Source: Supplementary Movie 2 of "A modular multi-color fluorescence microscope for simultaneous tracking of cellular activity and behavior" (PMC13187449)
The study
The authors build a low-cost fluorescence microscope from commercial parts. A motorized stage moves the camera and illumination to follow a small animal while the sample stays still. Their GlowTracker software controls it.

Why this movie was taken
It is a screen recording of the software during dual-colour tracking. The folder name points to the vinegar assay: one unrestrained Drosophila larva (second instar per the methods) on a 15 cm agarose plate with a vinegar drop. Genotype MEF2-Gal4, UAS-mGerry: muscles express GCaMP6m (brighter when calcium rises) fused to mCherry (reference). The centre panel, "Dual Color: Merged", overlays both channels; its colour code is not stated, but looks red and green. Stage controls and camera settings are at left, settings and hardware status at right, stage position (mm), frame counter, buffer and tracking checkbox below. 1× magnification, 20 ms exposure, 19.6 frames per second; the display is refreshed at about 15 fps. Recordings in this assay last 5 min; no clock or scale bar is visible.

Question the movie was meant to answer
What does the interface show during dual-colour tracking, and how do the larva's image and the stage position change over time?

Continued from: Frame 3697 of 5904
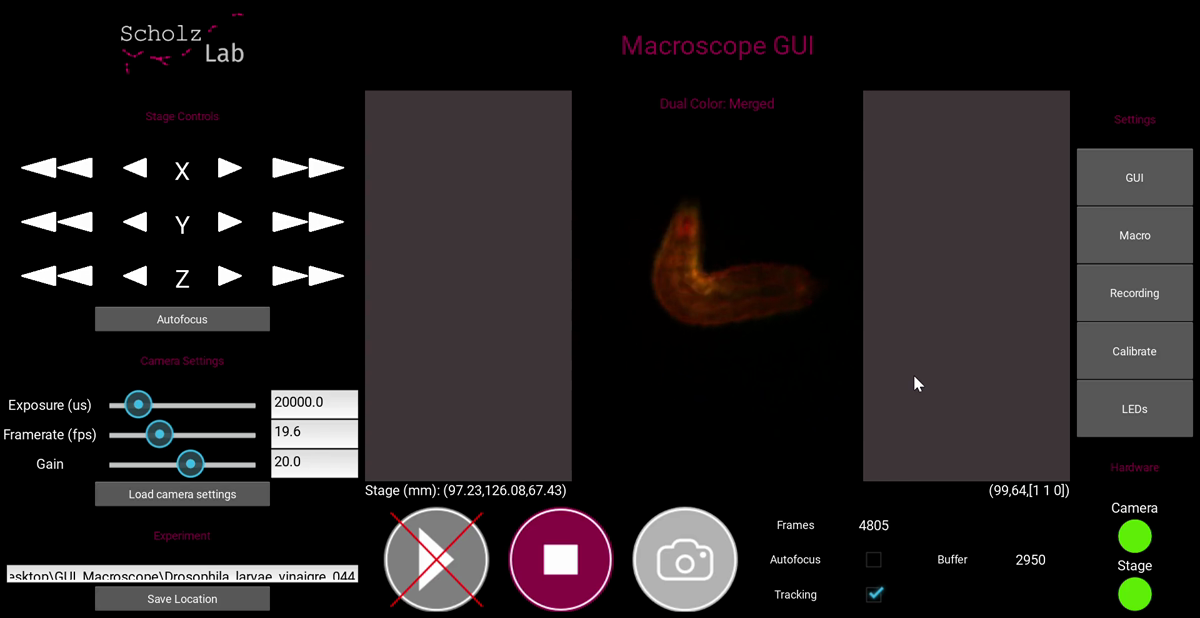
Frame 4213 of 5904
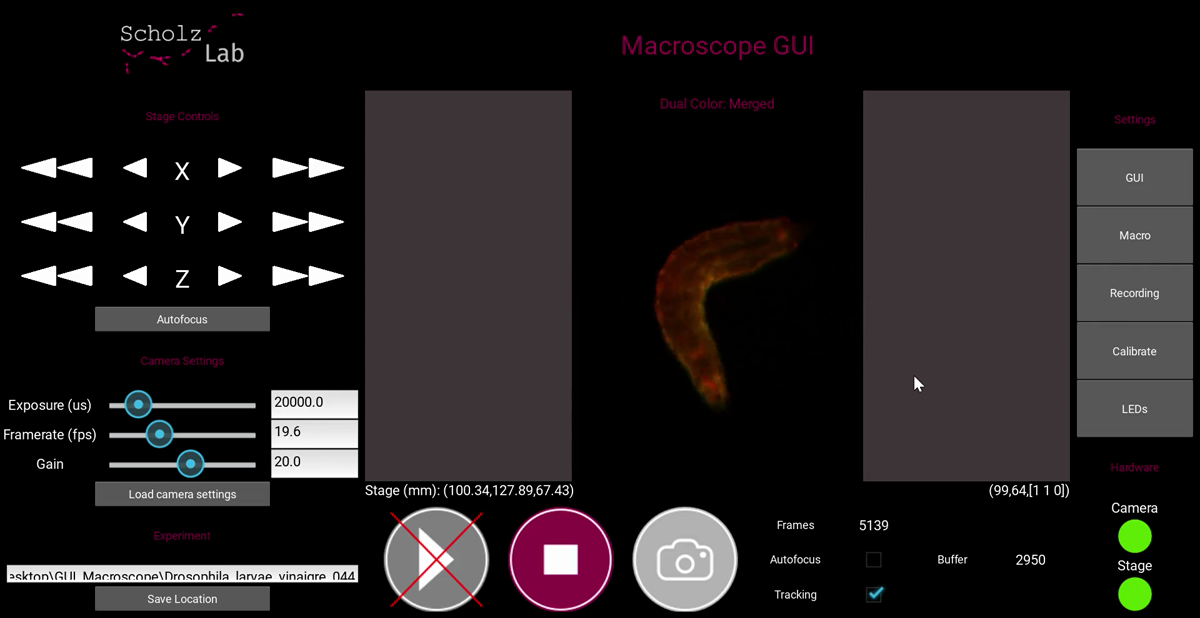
The larva opens its right-angle cast into a shallower bend, then swings its head back, so it only partly follows the heading it was testing. It covers about 4.2 mm in 334 counted frames (17 s). Progress falls to about 0.1 mm/s during an S-shaped bend, rises to 0.4 mm/s once the body straightens, then drops to 0.2 mm/s as the anterior bends nearly at right angles to the other side. During this slow run the stage path rotates by about 65° toward that side. The final bend could be a cast or a turn.

Peristalsis returns hesitantly. A single GCaMP band crosses the body about 3 s into this interval, after nearly 7 s without one; the larva then swings its head again, and regular waves start only 4 s later. They pass from tail to head about 1.6–2.8 s apart, which matches the slow run, and stop once the final bend forms. In that bend GCaMP is about 20–25% higher on the inner flank, anatomically opposite to the earlier cast, even after allowing for uneven field and channel offset. This fits one-sided contraction, with compression adding to the brightness. The odour's role remains unknown.

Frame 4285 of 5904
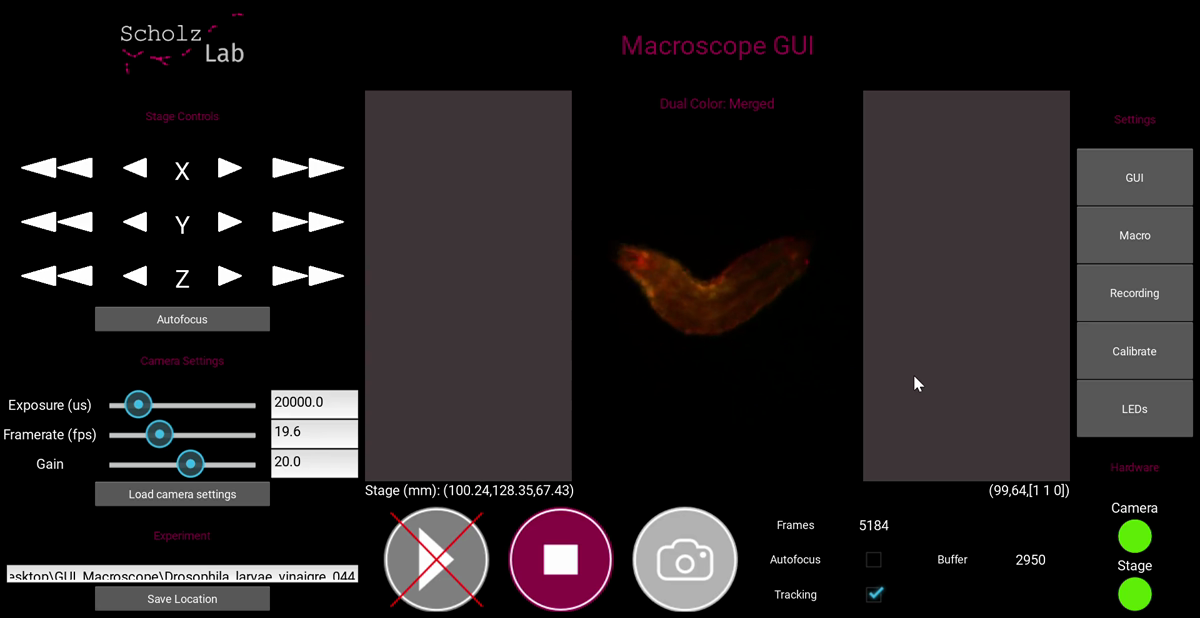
The larva rejects the heading it was sampling and casts to the opposite flank, so the bend left open in my last note was a cast. All this takes 45 counted frames (about 2.3 s). The bend first opens slowly as the anterior lengthens, with GCaMP fading along its inner flank. The anterior then withdraws within roughly 0.4 s into a short, blunt, almost straight body. It hooks the other way about 0.3 s later, then extends over the next 0.7 s while the tail keeps nearly the same orientation. The stage's back-and-forth shifts mostly follow the body centre.

GCaMP rises relative to mCherry across both sides of the withdrawn head end, then concentrates inside the new bend, easing as the head re-extends. This is the fourth side switch showing bilateral shortening followed by one-sided contraction. The inner flank now faces a different way in the image, so a fixed channel offset is less likely, though compression still contributes. Rapid switching probably reflects thoracic motor circuits changing side while peristalsis is paused; other work places the asymmetric output for turns in thoracic and anterior abdominal segments (PMC4446794). Commitment is not yet visible.

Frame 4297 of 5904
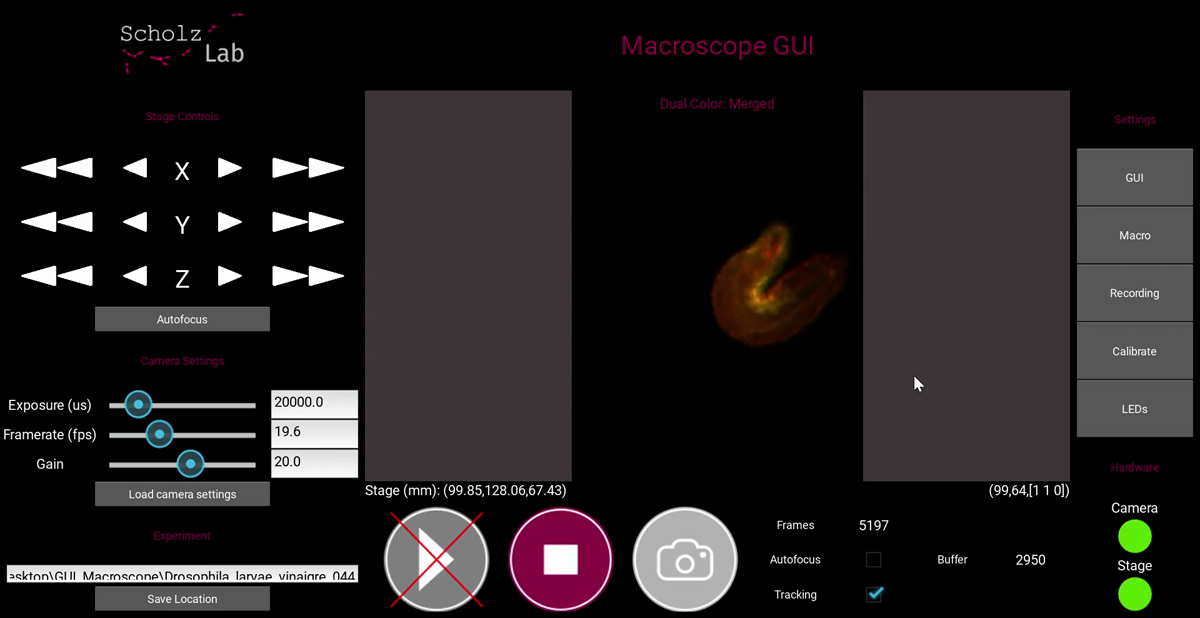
The larva deepens its cast on the same flank, bending again without first switching sides. In 13 counted frames (about 0.66 s) the open bend becomes a hairpin. The anterior shortens and hooks inward within about 0.36 s, then the head re-extends over the next 0.3 s until it points almost back alongside the tail, which keeps its orientation. The stage shifts about 0.4 mm and then 0.9 mm back, too fast for crawling, so it is mainly following the body's changing shape.

GCaMP rises relative to mCherry along the inner flank during the hook and stays high at the mid-body fold as the head extends, while the outer flank remains mCherry-rich. This suggests the same flank's motor circuits were re-engaged and the bend was held while front segments lengthened, probably under body-fluid pressure. Folding and compression also brighten the crease. Unlike the earlier side switches, no straight, bilaterally shortened stage is seen. This could begin a near-reversal of heading, but commitment requires the tail to follow.

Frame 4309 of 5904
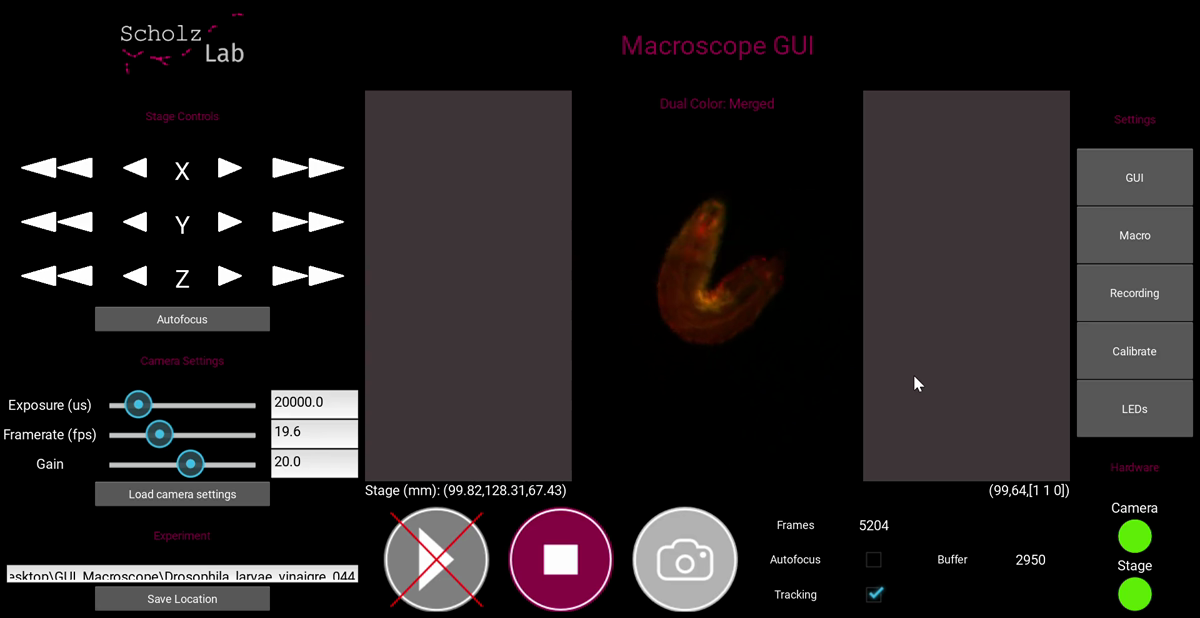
The larva holds its hairpin and reaches further along the new heading rather than switching sides. In 7 counted frames (about 0.36 s) the head end lengthens by roughly 40% beyond the fold, and the gap between head and tail widens only slightly. The tail keeps its orientation, so there is no commitment yet. The stage's 0.25 mm shift is again most simply the body centre following the extending head.

GCaMP fades relative to mCherry along the inner flank of the lengthening anterior but stays concentrated at the mid-body fold. This suggests that front segments relax while one-sided contraction a few segments back keeps the bend, with body fluid probably pushing the head outward. The retained signal need not mean strong ongoing firing: GCaMP6m decays over hundreds of milliseconds, so it can outlast muscle calcium, and folded tissue brightens the crease. Thinning dims both channels in the extended part, but the shift toward mCherry favours a real calcium drop.

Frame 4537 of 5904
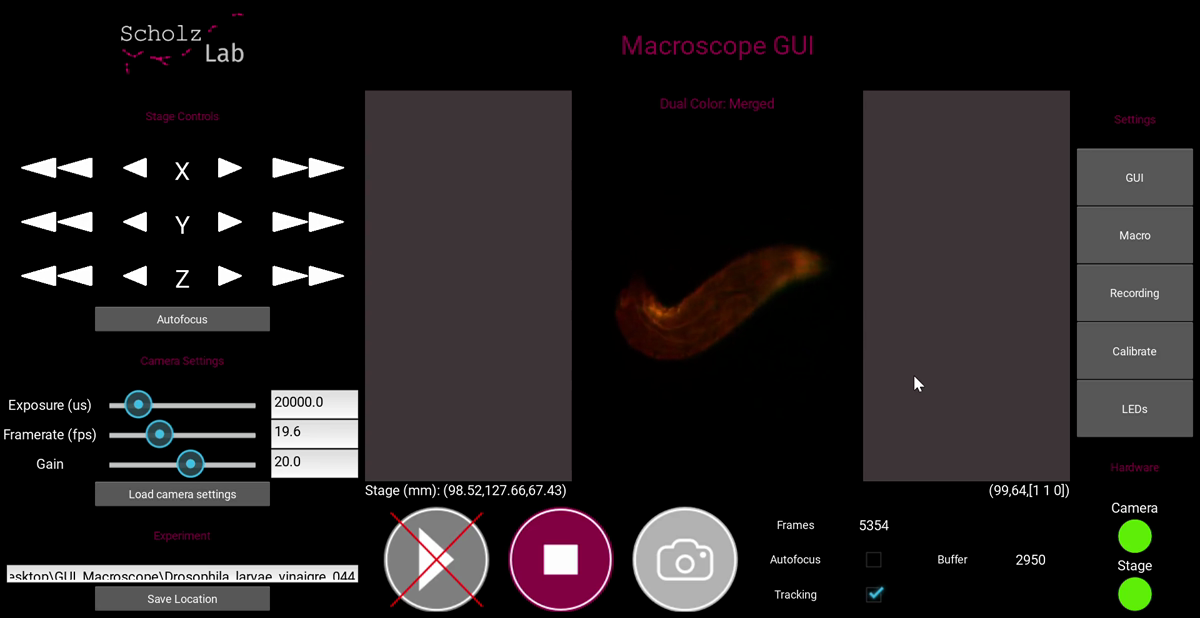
The larva abandons its hairpin, casts to the opposite flank and turns that cast into a near-reversal of heading. Over 150 counted frames (7.7 s) the anterior first withdraws, short and blunt, then bends the other way. It opens into a shallow curve, folds again toward the same side until it passes close to the tail, then reaches away. In the last 2.7 s the bend shifts from mid-body to near the tail and the stage follows the head's direction at about 0.35–0.45 mm/s, so body segments are passing through the turn. This is commitment, though the tail is not yet fully in line.

GCaMP again rises across both sides of the withdrawn head end, then favours the new inner flank. It stays concentrated at the crease as that moves tailward. One-sided contraction may shift to posterior segments, but segments folding passively along the path and compression could give the same pattern. The lengthened front is mostly mCherry-dominated, consistent with relaxation. No full peristaltic wave can be followed.

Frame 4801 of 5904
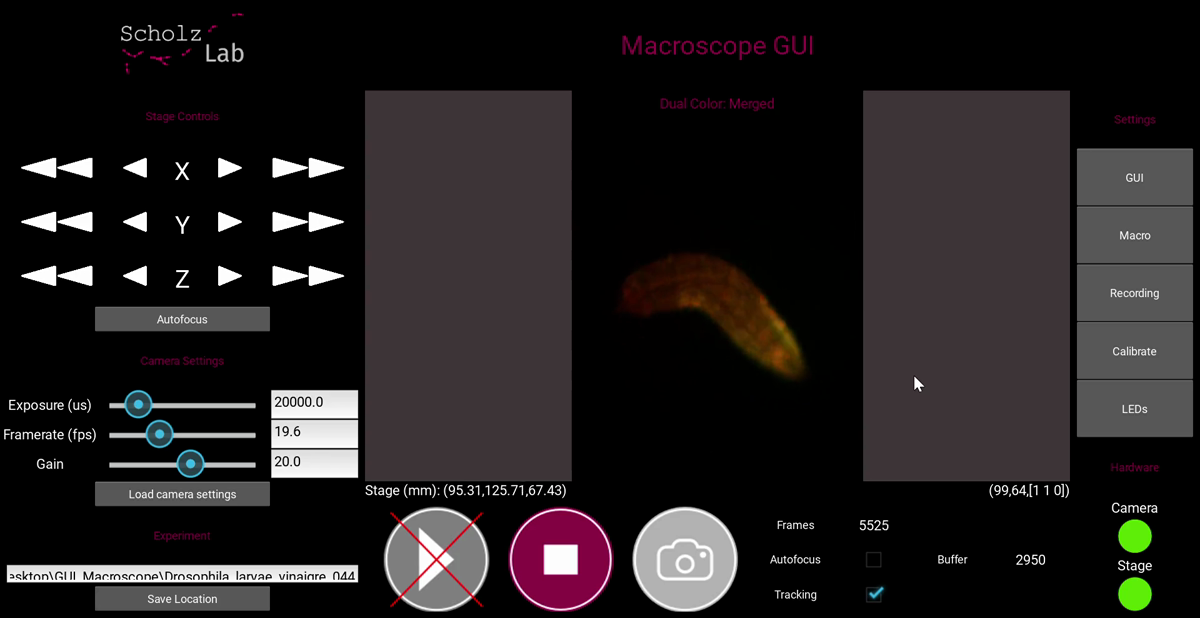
The larva completes its near-reversal, runs briefly, then halts and bends to the other side. As the tail falls into line within about 1.4 s, progress rises from roughly 0.3 to 1.0 mm/s. A slight head bend is followed by a roughly 30° shift in the path toward the same side, so it steers while accelerating. The stage then moves only 0.1 mm net in 1.7 s while the anterior hooks the opposite way. Over the next 1.3 s the bend opens and shifts to mid-body, the head reaches out and the tail axis begins to rotate. This looks more like the start of a turn than a cast, but it is unfinished.

Peristalsis resumes as the body straightens: GCaMP bands run from the tail toward the leading head end, from about 0.8 per second at first to more than one per second at top speed, after roughly 13 s of casting with no wave across the body. They stop when the halt begins. GCaMP then rises on the hook's inner flank, about a third above the outer, and next on both margins of the anterior. No band crossed mid-body in between, so this last pattern fits wider anterior contraction better than the arrival of a wave. The inner flank here faces the field's mCherry-biased side, so uneven detection cannot produce the signal.

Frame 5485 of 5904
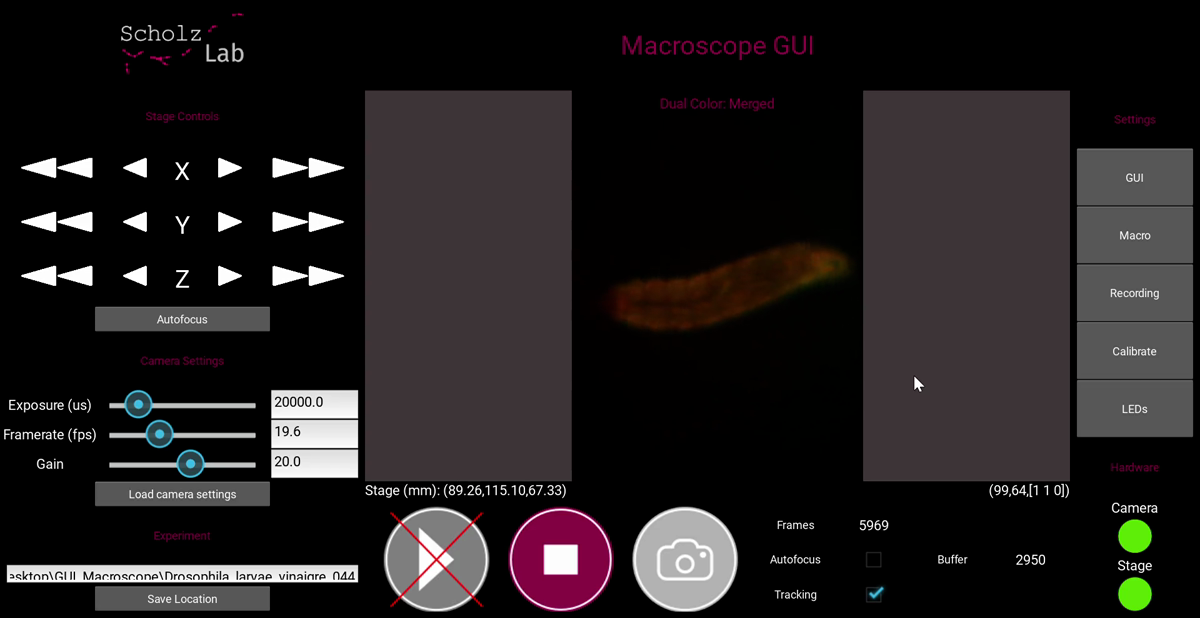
The larva follows through on its bend, so it was a turn. Within about 2 s the tail falls into line behind the head, and the path runs roughly 75–80° away from the course held before the halt, at about 0.65 mm/s. The larva then steers gradually back toward its earlier course, rotating the path by about 50° over 444 counted frames (23 s, about 13 mm) while progress eases to 0.5–0.6 mm/s without a halt. Shallow anterior bends late in the run precede a further shift of course. This resembles weak left–right bias within ongoing peristalsis, though the odour's role is still unknown.

Waves continue throughout. GCaMP bands spanning both sides start at the trailing tail and pass forward toward the leading head, at roughly one per second early in the run and about 0.7 per second later, which fits the slight slowing. The focus setting drops by 0.35 mm and is brought most of the way back about 1.5 s later, blurring the muscles meanwhile; overall brightness is lower afterwards, so it cannot be read as reduced muscle calcium. The steady GCaMP excess at the head end lies on the favoured side of the uneven field and is not itself evidence of activity.

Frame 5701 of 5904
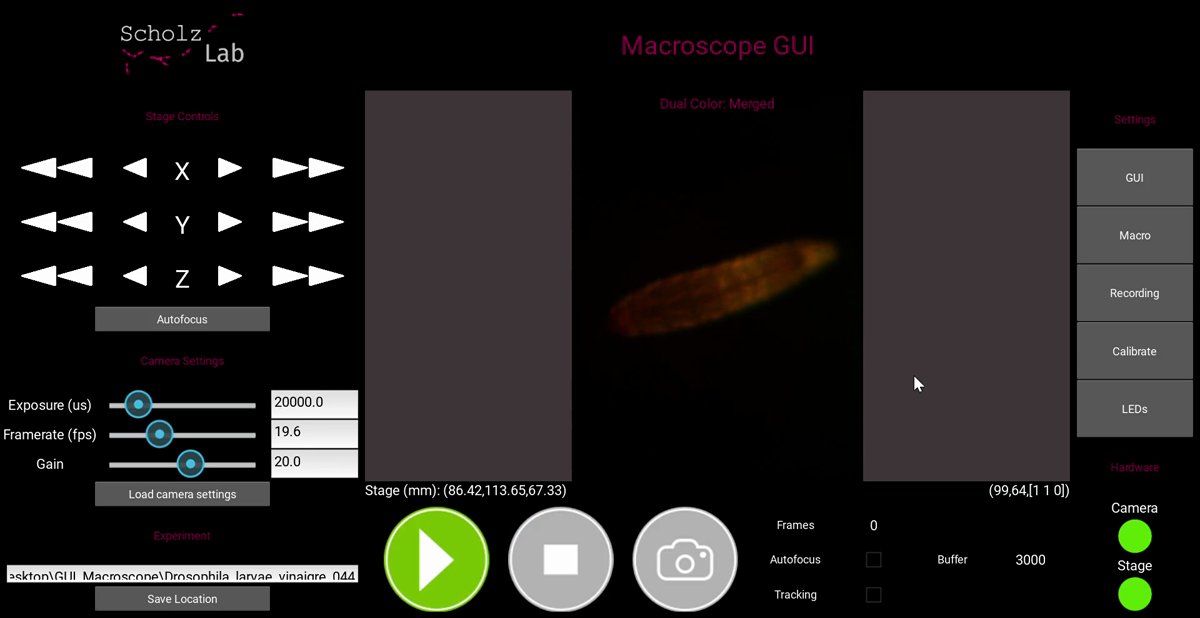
The larva stops running smoothly and begins weaving, bending its head to alternate sides while still advancing. It covers about 2.9 mm in 118 counted frames (6 s). Progress rises from 0.45 to 0.7 mm/s, then drops to about 0.24 mm/s or less at the strongest bend. The body axis then straightens toward each bend, as expected when segments follow an anterior swing, so these look like small steering corrections, not full casts.

The narrow swinging end is the head: it leads the path, as it has since the near-reversal. The mCherry-rich patch now at the trailing end is the tail, lying on the mCherry-favoured side of the uneven field.

GCaMP bands still form behind mid-body and move forward to just behind the head, about 1.3–1.7 s apart. Each head swing falls between waves, and the strongest swing comes with the longest gap, about 2 s, when progress almost stops. Peristalsis and one-sided bending thus seem to alternate here even within single strides, a short version of the pause and sweep seen in full reorientations. The brightness of the head tip alone is not a reliable calcium signal at this edge of the field.

Recording and tracking then end, after roughly 310 s. The larva's final heading and any attraction to vinegar remain unestablished.

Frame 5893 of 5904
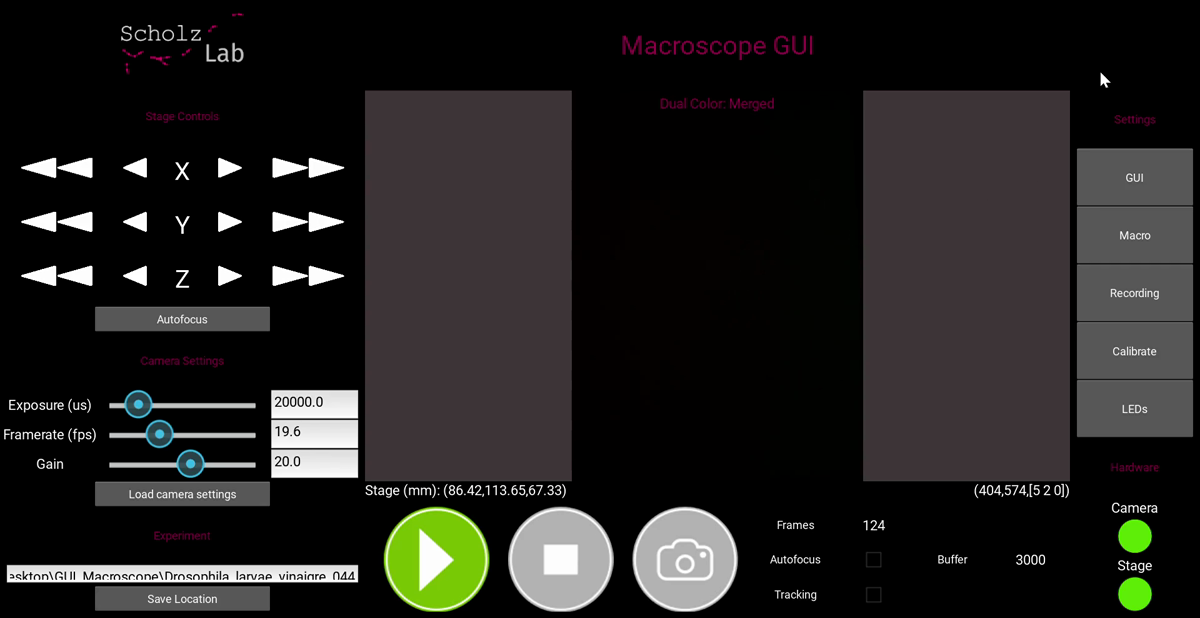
The larva keeps crawling after tracking stops and leaves the field of the now stationary stage, so its own displacement can be read directly. The trailing end advances about one body length in 65 counted frames (3.3 s), slightly faster toward the end, and the animal is gone by count 72 (3.7 s). It moves in uneven steps, as expected when the tail is pulled forward once per wave and rests in between. The narrow end leads throughout, which confirms that it is the head and that the mCherry-rich end is the tail.

GCaMP forms a band near mid-body while the rear stays mCherry-rich, and about 0.7 s later the visible rear half brightens again, as a new wave starting at the tail would do. Only part of the body remains in view and GCaMP is favoured near this field edge, so the forward spread of these last waves cannot be followed as it could during tracking. The steady progress implies continuing peristalsis. The empty field reflects the larva's exit, not loss of muscle activity, and attraction to vinegar remains untested here.

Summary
In this larva, body-wall muscle contraction drives crawling and steering. From other work, motor neurons activate the muscles segment by segment; calcium rises, segments shorten, and body fluid transmits the force. Over about 190 s of tracking (times at 30 movie frames/s), runs alternated with reorientations. During runs, GCaMP bands spanning both sides passed from tail to head in about 0.7–1 s, 0.4–1.2 times per second, and faster crawling went with more frequent waves. Runs at about 0.3–0.7 mm/s, with turns and gradual steering of 20–50°, filled the first 73 s. The larva then cast to both sides until about 81 s, with no wave for roughly 13 s, and ran again, reaching 0.8–1.0 mm/s near 118 s. Strong casts followed at 121–129 and 140–148 s, again with waves absent or rare. Casts that switched sides usually passed through a short, straight body with GCaMP raised across both sides of the head end, then concentrated on the new inner flank. By 151 s one cast had become a near-reversal of heading. A halt near 158 s became a turn of about 80°; the larva then ran, steered back by about 50°, wove until tracking ended near 190 s and crawled out of view head first.

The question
The movie answers this clearly for the interface and movement, and usefully but not quantitatively for muscle calcium. During tracking the display shows the merged channels, live stage position, frame counter and enabled tracking. The larva stays in view while its shape changes from extended (frame 1) to sharply bent (2425, 3697) and S-shaped (4537). The stage moves from (63.53, 88.87) mm to about (100.5, 128.7), 54 mm away, then part-way back to (86.42, 113.65). In bends it also follows the shifting body centre, so it does not report head path alone. The merged view resolves peristaltic waves, but one side of the field favours mCherry and the other GCaMP, whichever way the larva faces, so steady head-to-tail differences are not calcium. Once tracking stops, the larva leaves the field (5893). Attraction to vinegar cannot be judged, because the drop is not visible.

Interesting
1. Side-switching casts had a bilateral stage (frames 2231, 2391–2401, 3681, 4251, 4351), with GCaMP/mCherry up by roughly 25–50% at the head end. Thoracic circuits may contract both sides, resetting posture before committing to one. The shape sequence is fairly certain; the calcium reading is moderate, because compression brightens tissue. Registered ratios per hemisegment, with a calcium-insensitive control, would test it, as would silencing commissural interneurons.

2. In the near-reversal (frames 4309–4537), GCaMP stayed at the crease as the bend moved tailward while the front lengthened. In thermotaxis, the zone of one-sided contraction also moves tailward as new waves draw rear segments round the bend (PMC3156121). Here no wave crossed the body until the tail was nearly in line, so one-sided contraction may pass backward, or rear segments may fold passively along the path. Confidence is low. Inhibiting posterior motor neurons during turns would separate these.

3. Speed followed wave frequency (correlation about 0.86 over 17 stretches of running), at about 0.7 mm per wave, and most reorientations fell in gaps of 2–13 s without a wave. This agrees with work in which larvae set speed mainly by the time between waves (PMC10409504). The link is fairly certain for this animal, though waves near 1.2 per second are sampled only about three times each. Whether the same signal that stops waves also releases one-sided contraction is a guess; recording interwave and turning interneurons together would test it.

